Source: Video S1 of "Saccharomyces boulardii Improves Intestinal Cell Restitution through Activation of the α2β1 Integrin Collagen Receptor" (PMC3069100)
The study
The authors test whether material released by Sb affects the movement of intestinal epithelial cells, using scratch wounds in cultured human colonic cell monolayers and yeast-fed mice, and examine the part played by integrins.

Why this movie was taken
It is the untreated condition, to be compared with a companion movie (Video S2) of cells given Sb supernatant. The caption mentions no Sb; the text describes the comparison condition as unused Sb culture medium. A confluent monolayer of HCT-8/E11 human colonic adenocarcinoma cells was wounded with a sterile tooth-pick and filmed in a temperature- and CO2-controlled chamber through a 10× objective. Single panel, transmitted light (phase contrast), no fluorescent marker. The paper states one image every 5 min for 5 h; the file has 151 frames, more than that implies, so the time per frame is uncertain. No clock or scale bar is visible in the supplied frames.

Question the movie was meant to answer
How do the wound edges and the cells beside them behave over time without Sb supernatant?

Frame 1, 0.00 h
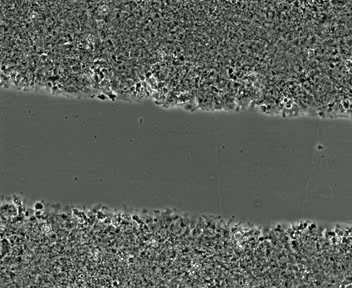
HCT-8/E11 cells are human colon carcinoma cells that still build an epithelial sheet: cadherin junctions hold neighbours together, and integrins anchor each cell to matrix on the dish. In the gut, a small breach is first closed by restitution, in which surviving cells flatten and crawl over the exposed matrix within hours, before proliferation contributes much. In other epithelia, cells at a free edge polarise toward the space, push out actin-driven, Rac-dependent lamellipodia, grip through new integrin adhesions and pull the followers along by their junctions. This movie asks how far that programme runs without yeast supernatant, giving the baseline for any added effect on integrin-based migration.

The sheet has just lost a strip of cells, and the two margins face each other across substrate that is empty apart from scattered specks, so any later cover must come from the margins. Away from the wound the cells remain tightly packed. Clumps of rounded, high-contrast cells and fragments line both margins, probably cells damaged or partly detached by the toothpick. A thin, smooth rim fronts parts of both edges; it could be early lamellae or torn cell remnants, and phase halo blurs the distinction. One frame cannot show whether either edge is moving.

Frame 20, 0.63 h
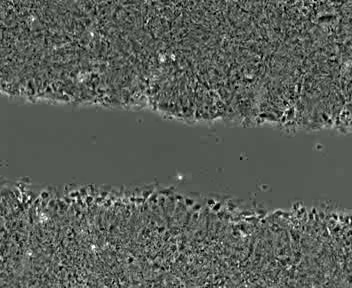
Both margins are now crawling onto the bare substrate, so HCT-8/E11 cells begin restitution without yeast supernatant. The gap has lost roughly a quarter of its width, and the large speck between the margins has stayed put, which rules out stage drift. The advance starts with no obvious lag and continues fairly steadily, faster at the lower margin; absolute speed depends on the uncertain frame interval.

Each edge moves as a nearly continuous front with no cells breaking away, suggesting that junctions hold the sheet together. At the lower margin, front cells have spread into larger, separately visible bodies behind a thin fringe. Because that fringe travels forward with them, early lamellae now look likelier than torn remnants. Cells behind it form streaks pointing toward the wound, consistent with followers being stretched or crawling themselves. The rounded clumps along the upper margin have thinned, probably through respreading or detachment.

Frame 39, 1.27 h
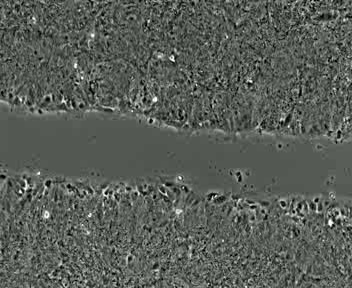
Both sheets keep migrating as cohesive fronts, so untreated HCT-8/E11 restitution is more than a brief recoil, but it is already losing speed. The gap loses a little under a quarter of its remaining width, and the closing rate falls by about a third from the first interval and goes on falling within this one. The slowing comes from the lower front, which drops to about half its earlier speed, while the upper front holds or slightly gains; the two now advance about equally. The upper edge carries its shallow step forward nearly unchanged, which suggests that junctions and tension along the edge spread the pull sideways; no leader-cell fingers form.

The upper margin now resembles the lower, with larger, separately visible cells behind its rim and more streaks aimed at the wound. Orientation toward free space is therefore spreading into the rows behind, consistent with followers stretching or crawling. The lower front has reached a stationary bright speck, confirming travel over fixed substrate. A dark clump appears abruptly just ahead of the lower front and a frame later lies farther out in the gap, where it stays. The front behind it is unbroken and no cell crawls at that speed, so it is probably loose debris.

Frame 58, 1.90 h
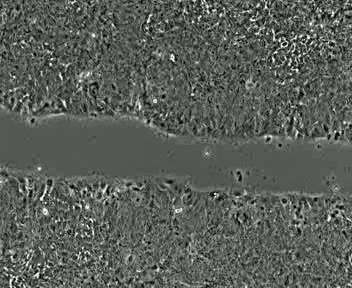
The untreated HCT-8/E11 sheets are still closing the wound, but restitution has dropped to roughly a third of its previous pace: the gap loses only about a tenth of its width, with most of it still open, so the fronts slow long before they could meet. Advance is now uneven along the margins. The upper edge steps more sharply because cells just beyond the bend moved farther than those before it, while much of the facing lower front barely moved. Traction, adhesion or resistance from the cells behind probably differs along the edge, though no finger forms and no cell crawls away.

Deep in both sheets, far from the wound, patches of cells develop bright outlines late in the interval. These cells may be contracting, rounding or loosening at their borders, although a focus change could contribute.

The bright speck the lower front had reached abruptly leaves that margin and settles in the gap, so it was only loosely attached. Other specks stay put, so the earlier evidence against stage drift still holds.

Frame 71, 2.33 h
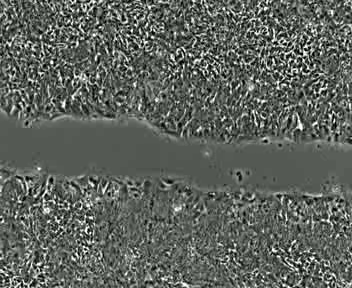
The HCT-8/E11 sheets still creep inward, but the larger change is now within the epithelium. The gap loses only about a twentieth to a tenth of its width. Because this interval is shorter, the pace is similar to the last one or slightly slower. Both fronts stay continuous, and the step in the upper edge persists without becoming a finger.

The bright-outlined state spreads gradually from the earlier deep patches across most of the upper sheet, almost to its margin, and enlarges unevenly in the lower sheet, whose middle remains flat-looking. These cells may be thickening, contracting or loosening at their borders, perhaps as tension redistributes through the sheet. Some bright bodies lying on the sheets blur, but several specks on the bare substrate keep nearly the same sharpness. With the patchy spread, this makes focus drift an incomplete explanation, though a small shift could exaggerate the contrast, and phase contrast cannot show whether junctions have opened.

Near the upper margin, more cells appear as streaks aimed at the wound several rows back, consistent with alignment extending into followers, though higher contrast may also expose existing alignment.

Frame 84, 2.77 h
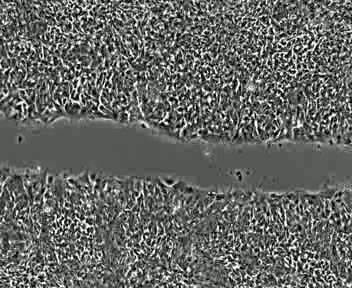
The untreated HCT-8/E11 sheets keep the same slow pace: the gap narrows by a little under a tenth, with the upper front contributing slightly more than the lower. The clearest advance is at the bend in the upper edge, where the lagging cells beside the step come forward and turn it into a gentler slope. Pull from neighbours through junctions, or tension along the curved edge, could favour this local filling. It suggests the margin is evening out rather than building a finger.

The bright-outlined state now fills most of the lower sheet, including its formerly flat-looking middle, and wound-directed streaks appear several rows behind that margin. Because this texture began deep, spread in patches and ends up in both sheets, it does not look like a wave launched from the wound edge. A sheet-wide change in cell height or contraction is possible. A focus shift is not excluded, but several specks on the bare substrate stay about as sharp as before.

A small dark body leaves the upper margin late in the interval and settles in the gap, probably loose debris rather than a migrating cell.

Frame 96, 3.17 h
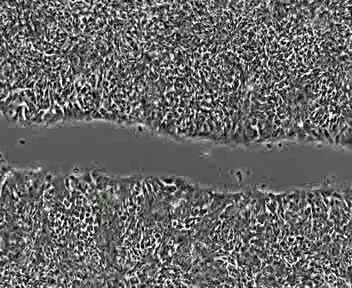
The untreated HCT-8/E11 sheets go on creeping at a small fraction of their first speed. The gap narrows by about 5-8 percent, with much open substrate left, so reaching the opposite margin is not what slows the cells. Why restitution fades this early is not visible; weaker protrusion, firmer adhesion or resistance from the packed cells behind are all possible.

Both fronts share the remaining advance, by small amounts spread along their length, with the lower contributing at least as much as the upper. On the lower front, the rim spreads a little past a curved dark body that had marked the edge, suggesting that lamellae still extend although the sheet moves slowly. Both margins stay continuous, and wound-directed streaks persist behind them.

The bright-outlined texture stops spreading: it holds in the upper sheet and fills most of the remaining flat patches in the lower one. The cells have therefore settled into a lasting state rather than passing through a brief contraction. Phase contrast cannot tell whether this is greater cell height, rounded borders or altered focus.

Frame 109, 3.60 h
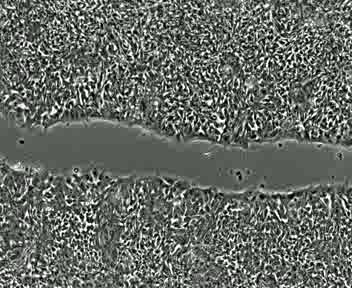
Untreated HCT-8/E11 restitution drops to its slowest so far, with the gap narrowing by only about 5 percent and a broad strip of substrate still bare. What progress there is is small and shared by both sheets, mainly around the bend, where upper front cells creep forward. That front cells keep a smooth rim without falling back suggests that adhesion and junctions hold the ground already gained.

The upper margin is now drawn into shallow arcs meeting at small forward corners. Such scalloping would fit tension along the edge, perhaps from actin cables linking neighbours, with cells at the corners gripping more firmly or protruding more. Neither actin nor adhesions are labelled, so uneven crawling explains it equally well.

Wound-directed streaks persist in parts of the follower rows, so alignment outlasts rapid advance. A dark body that leaves the upper margin drifts along the gap within a few frames, far faster than the fronts, so it is probably loose debris rather than an escaping cell.

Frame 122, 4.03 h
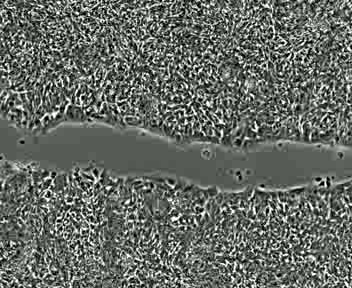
The untreated HCT-8/E11 sheets creep inward a little faster than in the last interval, without regaining their early pace. The gap narrows by about 8 percent, and much substrate remains bare. Both fronts contribute about equally: the upper gains along its lagging stretch and the bend, and front cells of the lower sheet edge up to a small fixed speck. The preceding lull was therefore not permanent arrest. Slow adhesion turnover or resistance from the packed followers could allow such small, local steps. Both margins remain continuous.

On the lower margin, a cluster of dark, bright-rimmed bodies appears over a few frames, then stays near the edge. It may be front cells rounding, blebbing or being shed, or debris landing there; phase contrast cannot tell which. The neighbouring margin stays intact and does not recoil, so any cell loss has not opened the sheet.

Cells deep in both sheets keep their bright outlines at about the same contrast, so the late state persists while the edges resume small steps.

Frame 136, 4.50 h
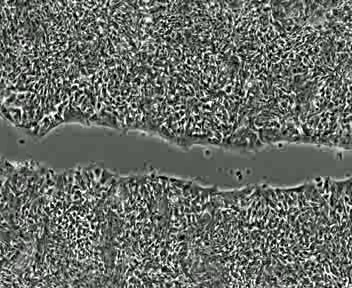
Untreated HCT-8/E11 cells keep restitution going at its slow late pace. The gap narrows by a little under a tenth, most near the bend, where both fronts advance. Near the cluster of dark bodies on the lower margin, the upper front nearly reaches a fixed speck. The cluster shrinks early to a few bodies, and the lower front draws level with them without a break or recoil. The lost bodies were probably loose debris or shed cells, not an injury that stopped the edge.

The upper margin's scallops sharpen, with one arc now ending in distinct small corners. This still fits tension along the edge held at stronger grip points, but uneven crawling is not excluded.

Follower alignment is weakening. Behind one stretch of the lower margin, wound-directed streaks look regular again, but over most of both margins the first rows have lost much of the orientation they showed near 2 h. Followers that are no longer stretched or crawling toward the gap would fit the small forward travel, although crowded bright outlines also make direction harder to read.

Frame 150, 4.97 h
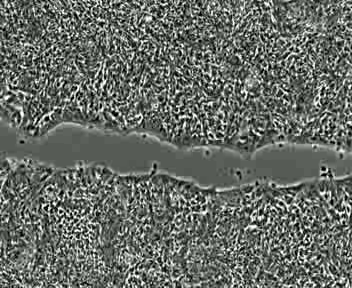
Untreated HCT-8/E11 cells end the filmed period still crawling slowly, with the wound open along its whole length. The gap narrows by about a tenth again, and roughly a third of its starting width remains.

The clearest change is at one corner of the upper margin, where a faint fringe already ahead of the edge fills in and its flanks draw back into a sharp point, cutting the local gap by about a quarter. The arc beyond it hardly moves. In cultured epithelial gaps, purse-string tension favours inward-curved edges, and tongues protruding into the gap tend to wait until neighbouring stretches catch up (PMC4510701). The reverse here suggests that the corner cells are crawling actively while tension may hold the edge between grip points. The point is short and stays joined to the sheet, perhaps an incipient leader but not yet a finger.

The lower front gains slightly, partly facing that arc. Beside it, the remaining dark bodies shift abruptly to just ahead of the edge, and another stalked dark body stands on the lower margin nearer the bend. The margin behind both stays intact; debris or shed cells are likelier than migrating ones.

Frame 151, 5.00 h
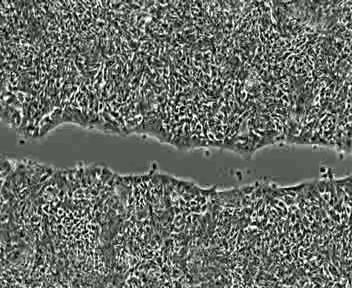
The HCT-8/E11 sheets do not visibly advance in this last single-frame step. Both margins hold the same outline, including the sharp point and scallops of the upper front, and the dark bodies stay ahead of the lower one. At the slow late pace, one frame is too short to show crawling, so this is not evidence of arrest. The absence of recoil does fit edge cells that remain anchored and joined to their neighbours. Texture shifts among the followers are no larger than frame-to-frame flicker.

As a baseline, untreated cells start restitution promptly and move as cohesive sheets, then slow with bare substrate still between them. Cells given Sb supernatant could therefore differ by sustaining the early pace or by protruding and turning over adhesions faster. This movie shows neither integrin activity nor what limits the untreated cells.

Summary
HCT-8/E11 cells close the wound by restitution: two cohesive sheets crawl over bare substrate, with edge cells spreading forward and neighbours staying attached. Migration probably depends on actin-driven protrusion, integrin grip and cadherin junctions, but none is labelled here. Both margins advance without obvious lag, the lower one about twice as fast at first. By 0.63 h the gap has lost about a quarter of its width, and by 1.27 h about two-fifths. Cells behind the edges become streaks pointing toward the wound, so followers are stretched or crawl too.

Progress drops sharply between about 0.7 and 1.4 h, to roughly a quarter of the first pace. From then on both sheets creep at a low, fairly steady rate, slowest between 3.2 and 3.6 h, although ample substrate remains. About half the starting width is left at 1.90 h. A bright-outlined texture, first seen deep in the sheets, spreads through both from about 1.8 to 2.8 h and then persists. Follower alignment, strongest at about 2-3 h, fades by 4.5 h. Late on, the margins become scalloped, and one corner of the upper edge sharpens into a point by 4.97 h. At 5.00 h roughly a third of the typical starting width remains open, less at that point.

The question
Without Sb supernatant, both edges advance promptly as continuous fronts, then slow and leave the wound open. Cells beside them spread and align toward the gap, then lose much of that alignment; no cell is clearly seen migrating away alone. The movie answers this clearly for edge behaviour: 0.00 to 1.27 h shows the fast phase, 1.90 to 4.50 h the slow one, and 5.00 h the incomplete closure. It answers only partly for the cells behind, because phase texture does not report cell height or junctions. Absolute speed is uncertain because the frame interval is. In the companion Video S2 the gap also closes fast at first, but the fronts keep moving and meet along much of the wound by the end. That is one wound per condition; Sb's effect and integrin involvement need replicate wounds and integrin measurements.

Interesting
1. The sheets slow while free substrate remains, and the drop comes early, before the bright-outlined texture appears. Protrusion may weaken, adhesions may turn over slowly, or followers may resist. Slowing is very likely real; its cause is unknown. Traction-force microscopy, tagged paxillin and medium replacement mid-assay could separate these, with a fresh wound testing for fading culture conditions.

2. Smooth margins become concave arcs between forward corners, and at 4.97 h one corner has sharpened while its neighbouring arc hardly moves. Edge tension may be held by actomyosin cables between grip points, with corner cells as incipient leaders. The shape change is clear; the mechanism is a guess. Live F-actin and myosin imaging, laser cuts along arcs and local Rac inhibition could test it.

3. The bright-outlined texture starts deep and about doubles the sheets' contrast after most of the slowing has happened, so it is more likely a companion or consequence of the slow state than its first cause. Cells may thicken or contract. No comparable rise occurs in the single S2 wound. Several specks on the substrate stay sharp as it spreads, which argues against focus drift alone, but my confidence is low. Autofocused z-stacks with membrane and junction markers would measure cell height and junction integrity; myosin inhibition would test contraction.

